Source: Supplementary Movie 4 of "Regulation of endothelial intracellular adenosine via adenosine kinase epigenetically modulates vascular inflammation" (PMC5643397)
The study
The authors ask what adenosine inside endothelial cells, and adenosine kinase (ADK), the enzyme that converts adenosine to AMP, do in blood vessel inflammation. They use cultured endothelial cells and mice in which Adk is deleted in endothelial cells (floxed Adk with Cdh5-Cre, called ADK VEC-KO).

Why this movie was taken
It is one of four intravital movies of leukocytes in postcapillary venules of the cremaster muscle: control (ADK WT) and ADK VEC-KO mice, each without or with TNF-α. This one is an ADK VEC-KO mouse injected intraperitoneally with murine TNF-α (10 µg/kg); 4 hours later the muscle of the anaesthetised mouse was exteriorised and superfused with warm buffered saline. Single greyscale panel from an upright microscope, 40× saline-immersion objective; no fluorescent marker is described. No clock, scale bar or label is visible in the frames supplied; frame interval and pixel size are not stated. The paper counts a leukocyte as adherent if it stays attached for longer than 30 s.

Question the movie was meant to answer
How do leukocytes behave along the venule wall in a TNF-α-treated mouse lacking endothelial ADK?

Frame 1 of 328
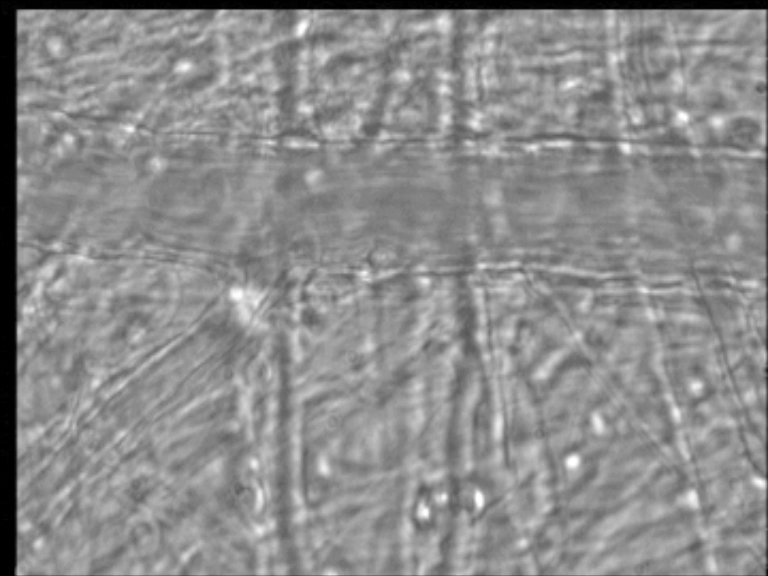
A postcapillary venule crosses the cremaster muscle, its endothelium forming two thin, roughly parallel walls, and a smaller vessel, probably a tributary, meets it obliquely. The lumen looks smooth and faintly streaked along its axis, which suggests red cells moving too fast to resolve, although a single frame cannot prove flow or its direction. The narrow bands crossing the field are probably capillaries and muscle fibres at other depths.

In inflamed venules generally, TNF-α makes endothelium display E- and P-selectin, which catch leukocytes so they roll, and ICAM-1 and VCAM-1, which bind activated leukocyte integrins and stop them. Here the endothelium has had about four hours or more of TNF-α exposure, enough time to make these proteins, but it lacks ADK. Without ADK, adenosine should build up inside the cells instead of becoming AMP; the movie asks whether that changes leukocyte capture.

At this moment the walls are mostly bare. One rounded, cell-sized outline lies on the luminal side of the wall downstream or upstream of the junction, probably a leukocyte, and a few fainter pale bodies lie over the lumen. No dense leukocyte lining is evident. Whether any of these cells is rolling, adherent or merely passing needs later frames, and the effect of ADK loss needs the TNF-α-treated control.

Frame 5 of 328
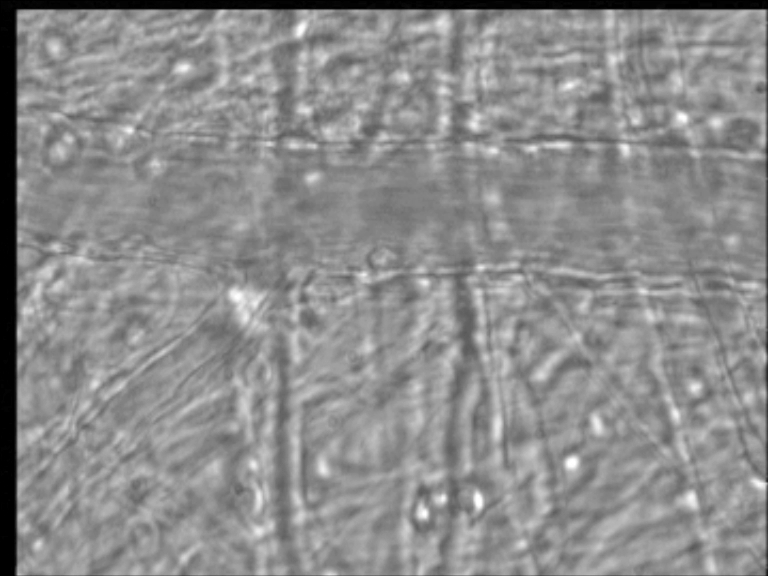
The leukocyte on the venule wall near the tributary junction keeps its place while blood flows past it. Its rounded outline stays over the same stretch of endothelium in every frame, while the fine texture of the lumen keeps changing, as expected of red cells moving too fast to resolve. Something is therefore probably holding the cell against shear: either integrins bound to endothelial ICAM-1 or VCAM-1, or selectin bonds during very slow rolling or a brief pause. With no known frame interval, these few frames cannot show that it meets the 30 s criterion for adhesion.

The pale bodies over the lumen also hold position, so they are not cells carried in the stream; they could be leukocytes on the near or far wall, or structures in overlying tissue. Two rounded bodies near the opposite wall look sharper but barely move, which may be only a focus change. No new leukocyte is clearly captured.

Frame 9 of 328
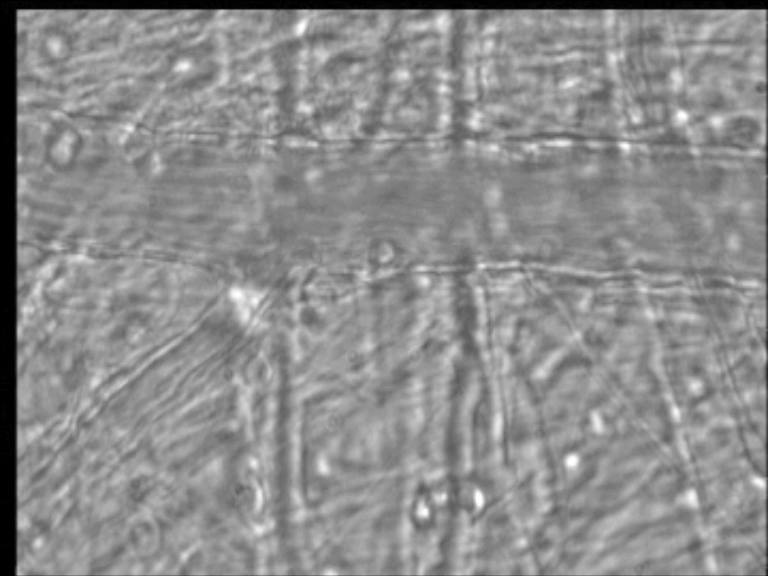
The leukocyte beside the tributary junction is still in contact with the same patch of endothelium, but it may not be fully stopped. The upstream edge of its outline stays over the same wall mark, whereas its bright centre edges downstream by a small fraction of a cell diameter. That is far slower than the streaks changing in the lumen, so bonds are holding it against shear. This fits very slow rolling on selectins, perhaps with partly engaged integrins; a stationary cell seen through a small focus change is still possible, and so is a moving cell lying over a fixed one.

Near the opposite wall, the more luminal of two rounded bodies also creeps downstream while its neighbour stays put, so it is probably a leukocyte that has begun to roll. A faint rounded shape near the junction is too indistinct to call a capture. With the walls still sparsely occupied, this short interval alone says nothing about the effect of ADK loss.

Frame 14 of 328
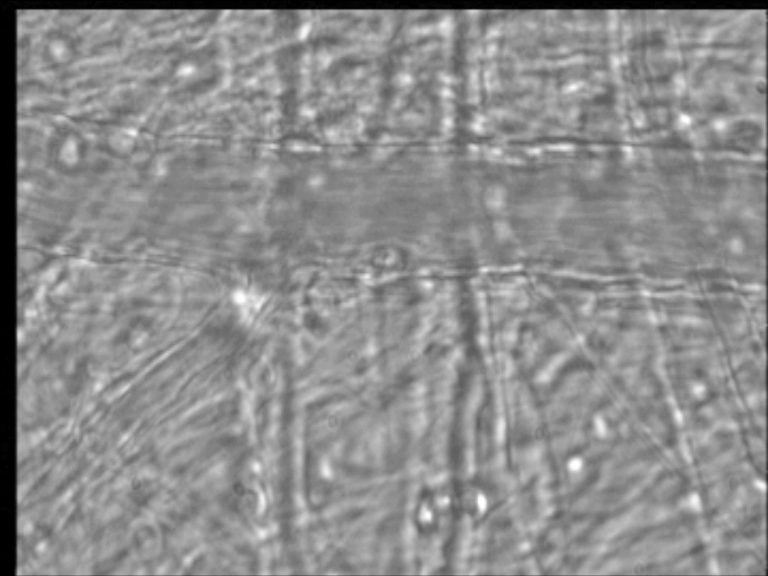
The leukocyte near the tributary junction remains in contact with the endothelium: as the muscle shifts, probably with breathing, its outline moves with the venule wall and keeps almost the same place relative to it. The lumen's fine streaks go on changing beside it, so its bonds still hold against flow. Its outline looks lower and its centre less bright at the end, but both fluctuate from frame to frame with focus, so I would not call this the flattening that can follow firm integrin adhesion.

Most pale bodies over the lumen move only with the tissue, which fits cells held on the near or far wall, or structures outside the vessel. Two others are different. The more luminal body near the opposite wall, and a faint body beside the near wall well downstream of the junction, each gain a small fraction of a cell diameter on their surroundings, both in the same direction. That slow, shared drift suggests leukocytes rolling on selectin bonds with the stream.

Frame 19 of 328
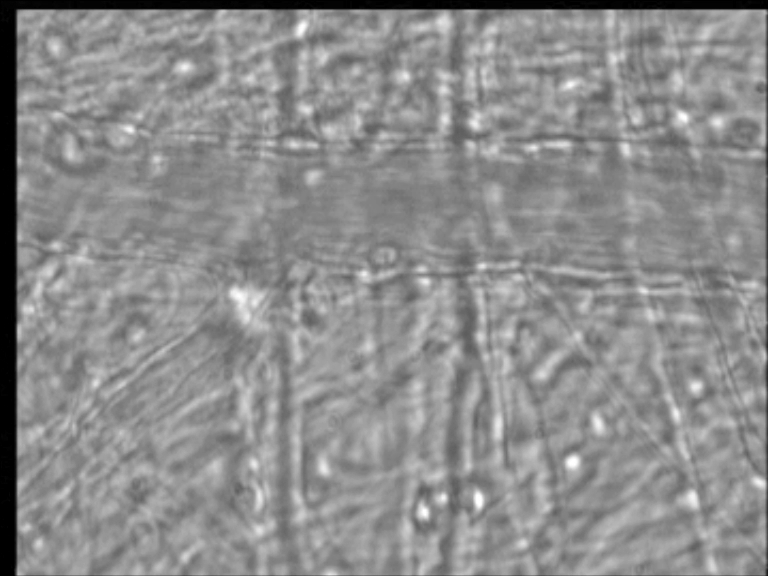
Leukocytes are rolling slowly along this endothelium. Near the opposite wall, the more luminal of two rounded bodies has now moved about a third to half a cell diameter downstream since the start, while the body beside it and the wall marks stay put. Its changing halo therefore comes partly from two outlines sliding past each other, not from focus alone. Selectin bonds that break at the rear as new ones form in front would give such a pace beside blood too fast to resolve.

The leukocyte near the tributary junction still overlies its patch of endothelium. Its bright centre has edged downstream by a similar or smaller amount while the upstream rim has not moved, so a slowly rolling cell may be passing a fixed body there. Its round profile gives no sign of flattening or crawling across the wall.

A small pale body just inside the opposite wall was already present and keeps its place, so it is a held cell or fixed structure, not a fresh capture.

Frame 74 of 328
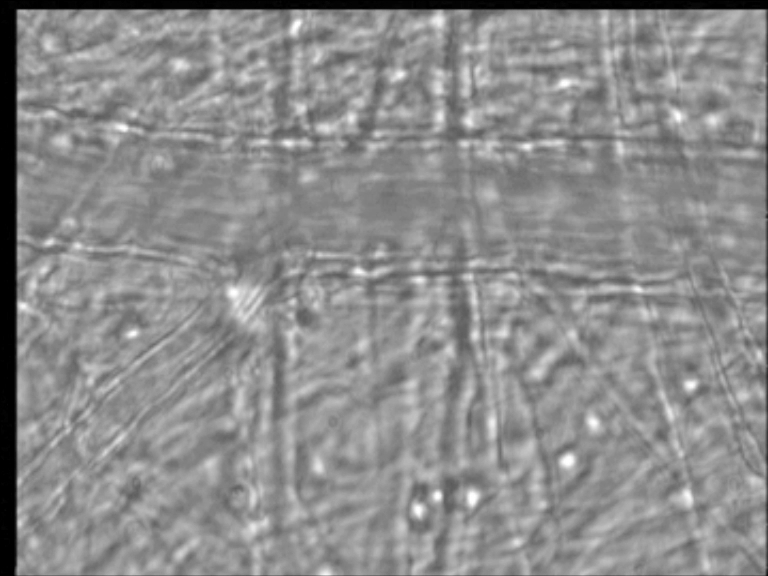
The leukocyte beside the tributary junction has rolled on. By about frame 28 its outline has separated from a second, fixed body on the same stretch of wall, and it is now over two cell diameters downstream. The early round profile was therefore two bodies: a cell rolling past, and something cell-sized that stays. The fixed body now looks like a low bump mainly because the focal plane changed near frame 52; it has not moved, so it could be a firmly held leukocyte or a feature of the wall.

Near the opposite wall, the rolling cell has travelled about three diameters and is sliding past the small pale body that holds its place, which is why that body brightens and then looks ringed. A third leukocyte has entered along the near wall upstream of the tributary and already advanced about one and a half diameters. All move the same way, as cells rolling on selectin bonds with the stream would. Few leukocytes are on the wall at once.

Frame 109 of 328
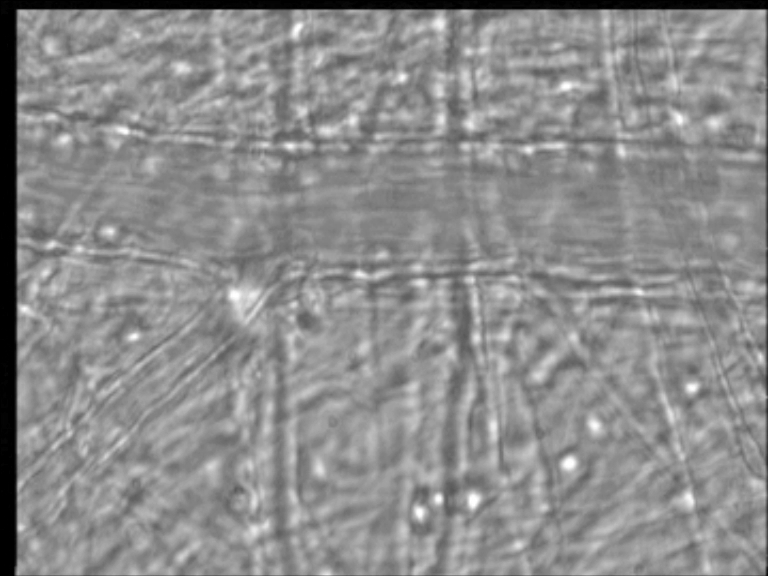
The leukocyte upstream of the tributary keeps rolling along the endothelium toward the junction. It can be followed without a break from the small outline seen earlier on this wall, gaining nearly one and a half cell diameters as its body sharpens into a bright centre with a dark rim. That steady pace is far slower than the unresolved red-cell stream, so selectin bonds are probably forming and breaking under shear, without integrins stopping the cell.

Other leukocytes travel the same way. The cell that left the junction region moves on along the near wall, almost two diameters over this interval, and two more advance near the opposite wall. The shared direction shows that blood runs toward and past the junction.

The low bump past the tributary stays at exactly the same place while these cells move, so it is a firmly held cell or a wall feature. No cell can be seen to stop.

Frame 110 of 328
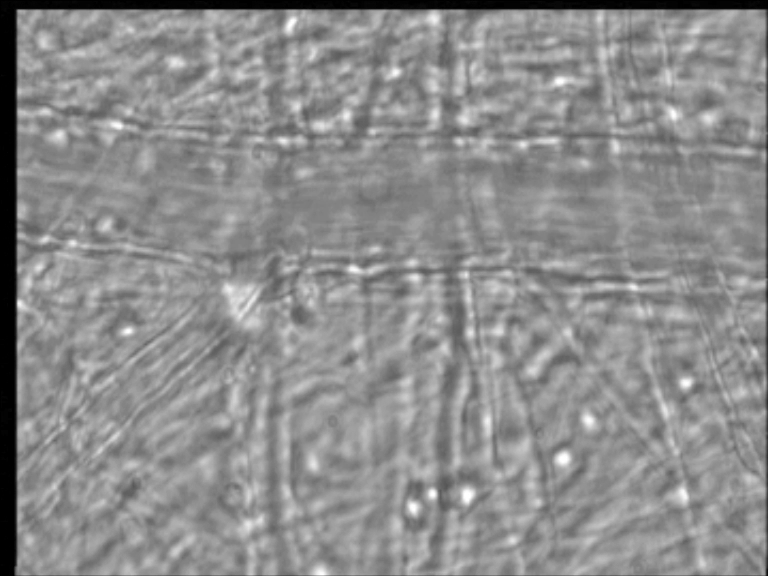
The leukocyte across the tributary mouth is still travelling slowly along the endothelium toward the junction, which strengthens the case for rolling over a fixed tether. The whole muscle shifts in this interval, but the cell shifts less along the vessel than the adjacent wall does, leaving a net advance of only a fraction of its diameter. It keeps its rounded profile beside the wall while the lumen's streaks change completely. Selectin bonds breaking at the rear as new ones form in front would give this pace, though slow, near-wall drift remains possible over so short a step.

If it is rolling, blood runs toward and past the junction. The tributary's slant fits that, since venules usually merge at an angle pointing downstream.

The low bump past the tributary moves only with the tissue. A faint outline trails behind the rolling cell, too indistinct to call a second leukocyte, and no new arrest is evident.

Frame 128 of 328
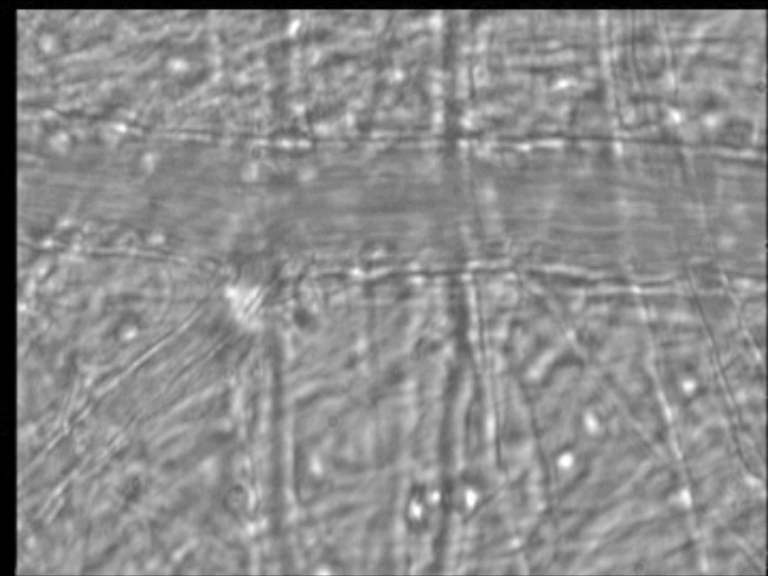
The leukocyte upstream of the tributary keeps rolling: it can be followed frame by frame to a point between one and a half and two cell diameters nearer the junction. Its outline changes between a bright spot, a crescent and a ring along the way, probably as it turns and passes through focus, so this is one cell and not a replacement. Selectin bonds still slow it without integrins stopping it. Behind it, another leukocyte enters along the same wall and moves the same way. Nearer the opposite wall, a further cell rolls past the level of the junction.

Past the junction, the low bump regains a larger, partly ringed outline at the same spot. The whole field is changing focus at this point, returning toward the plane seen at the start, so the outline reappears because of focus. Something cell-sized has stayed there throughout, either a leukocyte held by integrins or a fixed wall feature.

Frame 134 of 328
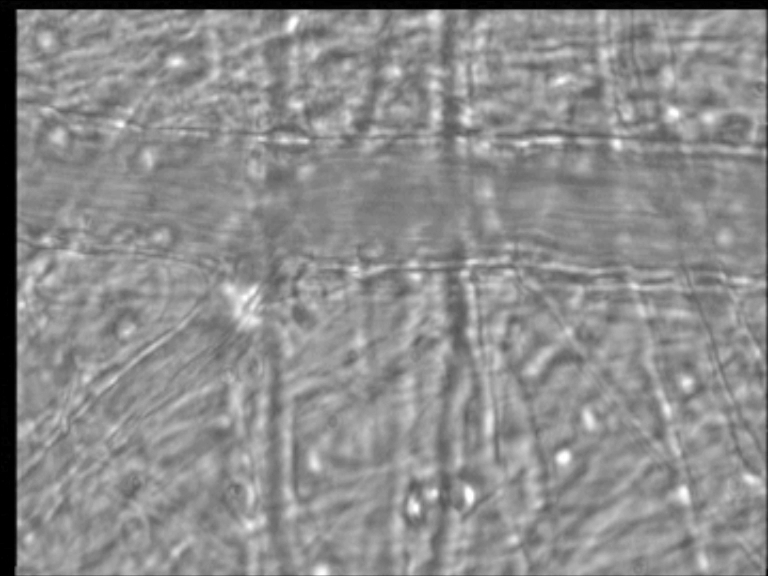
The leukocyte upstream of the tributary still rolls along the endothelium toward the junction. The muscle shifts slightly the other way, yet this rounded cell gains about a third of its diameter against it while the lumen's streaks change completely. Such a slow pace beside fast blood fits slow rolling, with selectin bonds, perhaps aided by partly engaged integrins, releasing and re-forming. Its ring is clearer at the end, so its earlier faintness was probably focus. The smaller body behind it on the wall also advances slowly, so a second leukocyte is rolling in its wake.

Past the junction, the partly ringed outline makes no downstream progress relative to the wall, as a held leukocyte or wall feature moving through focus would. Farther along that wall, a faint rounded outline does move: it is the cell that left the junction region earlier, still rolling downstream and changing in clarity as focus shifts.

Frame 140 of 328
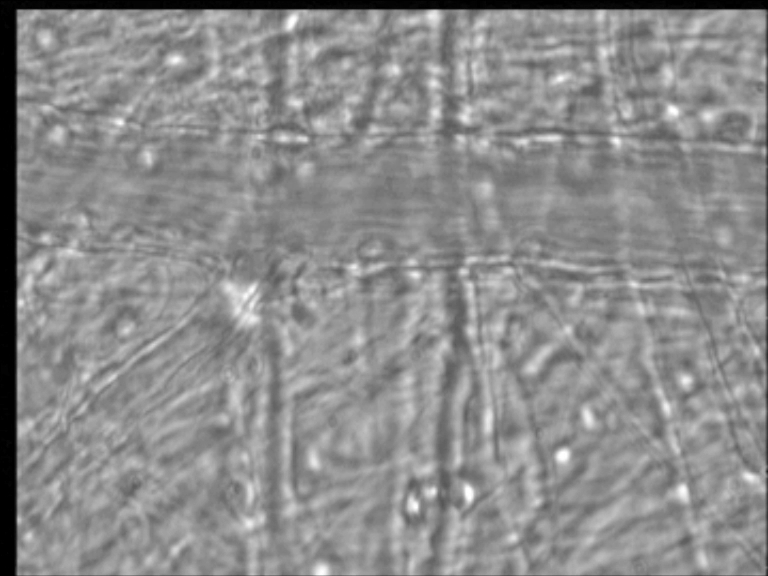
Two kinds of leukocyte behaviour, movement and apparent holding, now show side by side. The outline past the tributary junction widens into a fuller oval ring but keeps the same position on the wall while the lumen's streaks are replaced. This stationary, cell-sized body fits integrin binding to ICAM-1 or VCAM-1, although a wall feature is not excluded and the interval is too short to apply the 30 s criterion. The focal plane has returned to that of the opening frames, so I would not read the ring as spreading or transmigration.

Upstream of the tributary, the rolling leukocyte has not paused: it gains roughly another third of a diameter even as its outline weakens. The cell behind it advances along the same wall, and the faint outline farther downstream is the earlier junction cell still on its way. These cells slide over endothelium that slows them but does not hold them.

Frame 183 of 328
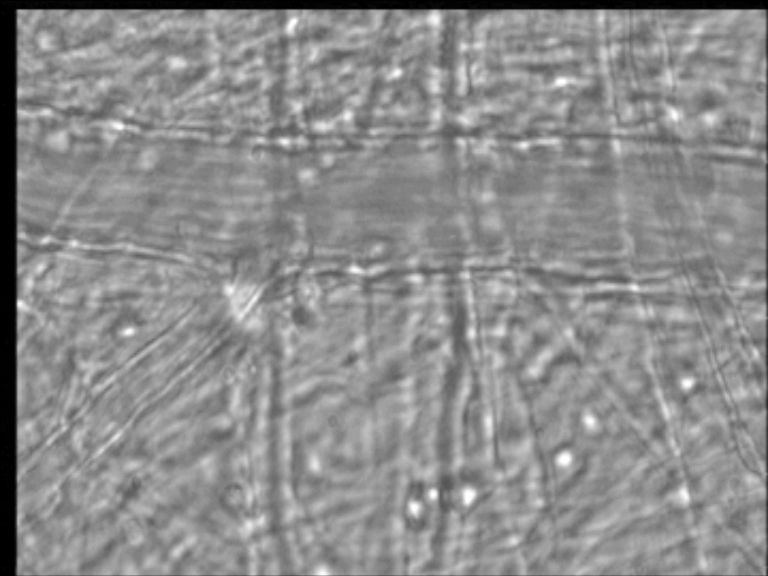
The leukocyte rolling upstream of the tributary has crossed the tributary mouth and is rolling again just past it. It can be followed all the way, more than four cell diameters. Around frames 140–148, as it nears the mouth, it slips forward about two diameters, several times faster than its usual pace, before slowing again. A run of broken selectin bonds or flow disturbed by the joining stream could cause such a slip. A second pale body then travels beside it on its luminal side, probably another leukocyte. The follower is still on the upstream wall, now faint.

Past the junction, the fixed outline shrinks from an oval ring to a low arc as the focal plane shifts back, so this is not flattening or transmigration.

Near the opposite wall, the pale body holds its place, while the smaller one beside it late is another leukocyte rolling past. No moving cell has arrested.

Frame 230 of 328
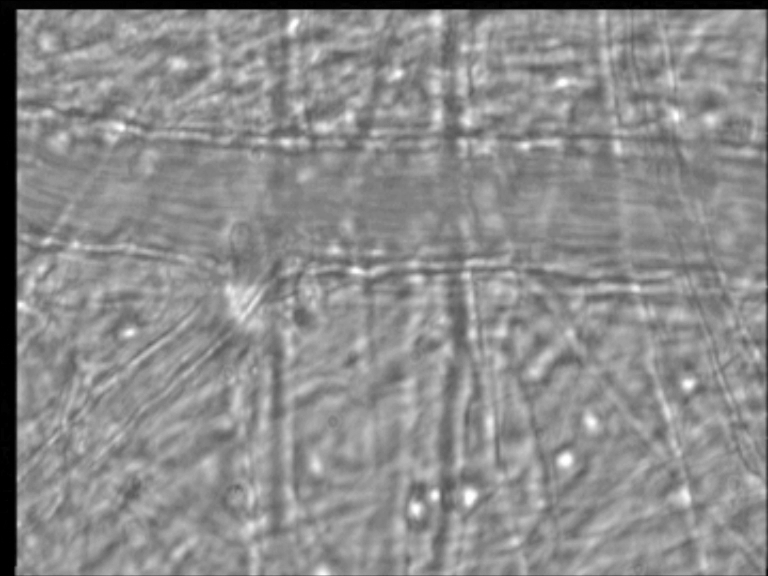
The leukocyte that crossed the tributary mouth keeps rolling slowly just past it. Its bright-edged body has gained about one and a half cell diameters over this interval and now nears the fixed bump ahead, while the lumen's streaks change in every frame. Selectin bonds, perhaps aided by partly engaged integrins, would give this pace. The paler patch on its luminal side advances slightly faster, so it is a second leukocyte and not part of the same cell. The low bump keeps its place, so whatever forms it is fixed while its neighbours move.

The oval outline at the tributary mouth is the leukocyte that followed along the upstream wall. It has rolled down to the edge of the mouth and, since about frame 205, moved only a small fraction of its diameter. This is a pause or tether, not proven arrest.

Near the opposite wall, the small body noted earlier has rolled on downstream, over two diameters.

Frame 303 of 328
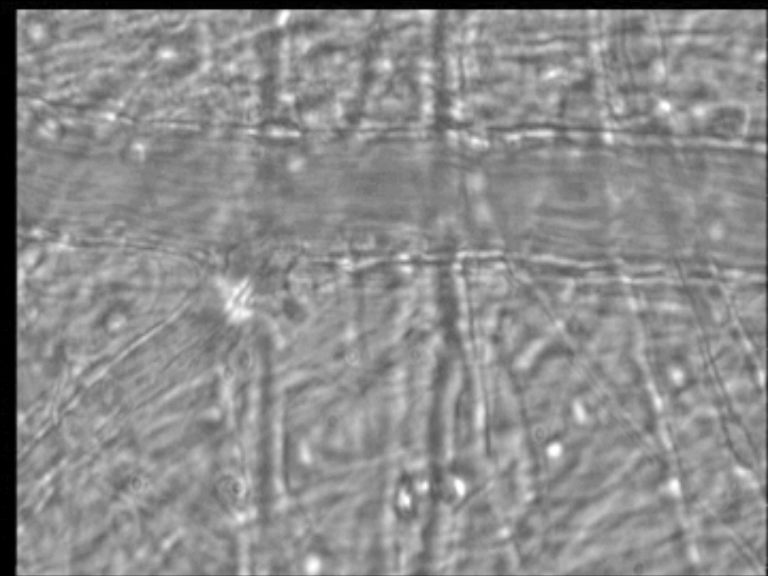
Leukocytes continue to roll along this endothelium without building up a lasting lining. The lead cell past the junction has moved about three cell diameters. On the way it slid across the fixed body, and for a time, around frames 266–290, the two outlines merged into one larger, brighter ringed profile, much as at the start of the movie. It has since emerged on the downstream side. The ringed body still on the wall is the fixed one, seen clearly because focus has shifted back toward the opening plane; its weakening to low arcs is not a release. The luminal companion has also moved on ahead.

The oval cell at the tributary mouth resumed its movement and reached the far lip of the mouth before it became too faint to follow, so its hold was temporary. Near the opposite wall, another leukocyte keeps rolling, while the pale bodies there move only with the tissue. Contact here is sparse and mobile; attributing that to ADK loss needs the TNF-α-treated control.

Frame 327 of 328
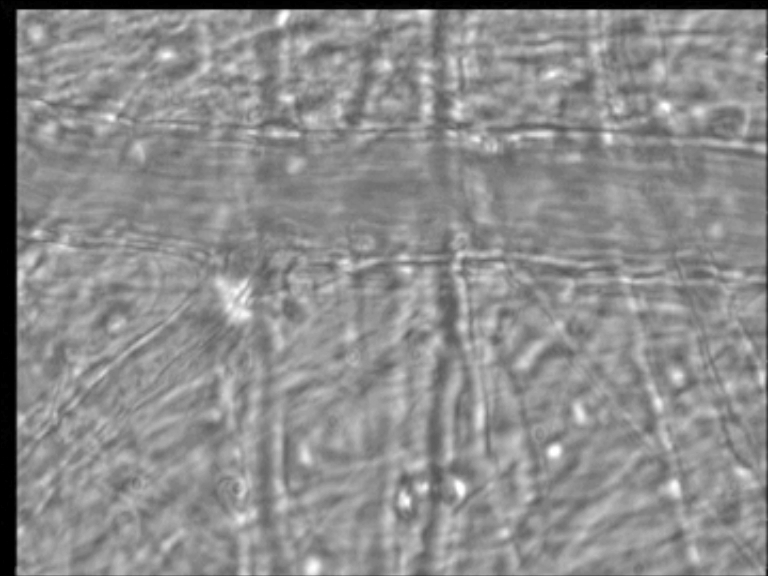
Leukocytes are still rolling sparsely along this endothelium as the movie ends. Past the tributary junction, the small rounded outline that sharpens on the luminal side of the wall is the cell followed from upstream; it has gained another one and a half diameters, and its companion ends beside it. The low arc left behind is the fixed body, still at the place it held in the first frame.

On the opposite wall, the small ringed body is another leukocyte that has rolled along that wall through most of the movie. It has now slowed to a fraction of its earlier pace, advancing much less than half its diameter over the last twenty or so frames. Integrins may be starting to engage, as they do when rolling gives way to arrest, but the movie ends before it can be called stopped.

No leukocyte lining has formed, and no cell is shown to meet the 30 s criterion. Weak integrin-mediated arrest without endothelial ADK would fit, but this movie cannot show that mechanism.

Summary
Inflamed venules catch passing leukocytes with selectins, which let them roll, and stop them through integrins binding ICAM-1 and VCAM-1. In this venule, TNF-α-exposed endothelium lacking ADK kept blood flowing and slowed leukocytes, but mostly let them keep moving. At least seven cells rolled the same way along the walls, in tracks lasting from about 100 frames to nearly the whole movie. The outline just past the tributary junction in frames 1–19 was two bodies: one rolled away by about frame 28, the other kept its place to frame 327 and is a held leukocyte or a wall feature. A cell that entered near frame 45 rolled about sixteen diameters by the end. It slipped forward quickly near the tributary mouth around frames 140–148 and passed the fixed body around frames 266–290. Its follower paused at the mouth from about frame 205 to 240, then moved on. A cell on the opposite wall slowed almost to a stop after about frame 306. No leukocyte lining formed.

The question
In this TNF-α-treated ADK VEC-KO mouse, leukocytes rolled sparsely along the venule wall, and no rolling cell was shown to arrest. A few bodies stayed fixed throughout, but none can be scored as adherent for 30 s: every sixth frame is a repeat, as when 25 frames per second are converted to 30, so if played at true speed the movie lasts only about 11 s. In the TNF-α-treated control movie, moving cells were about twice as dense along the vessel and rolled at broadly similar speeds; the untreated ADK VEC-KO movie had about as few as this one. That would fit weaker leukocyte recruitment without endothelial ADK, but it compares one venule per condition, with different contrast, and fixed cells were not counted reliably.

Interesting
The tissue jolts every 18 frames or so. At the playback speed inferred above this is about 98 per minute, which suits breathing in an anaesthetised mouse (moderately sure). Recorded timestamps and a respiration trace would test this.

The tracked cells averaged about 1.2 to 1.9 diameters per second on that timing, or roughly 9–14 µm/s for a cell of 7–8 µm. In mesenteric veins, leukocytes rolled at about 61 µm/s unstimulated and 7 µm/s after LPS (PMC3919751), so this is nearer the slow end and suggests that some inflammatory slowing remains without ADK (low confidence). Exteriorising the cremaster itself causes rolling that depends on P-selectin (PMC4396399). Calibrated tracking with P- or E-selectin blockade would show which selectin carries these cells.

Added adenosine lowers TNF-α-induced VCAM-1, ICAM-1 and E-selectin in cultured endothelial cells, through the A3 receptor (PMC7840179). Adenosine retained in ADK-deficient endothelium might instead act inside the cell. Staining these venules for the three proteins, with and without A3 blockade, would separate the two (a guess).

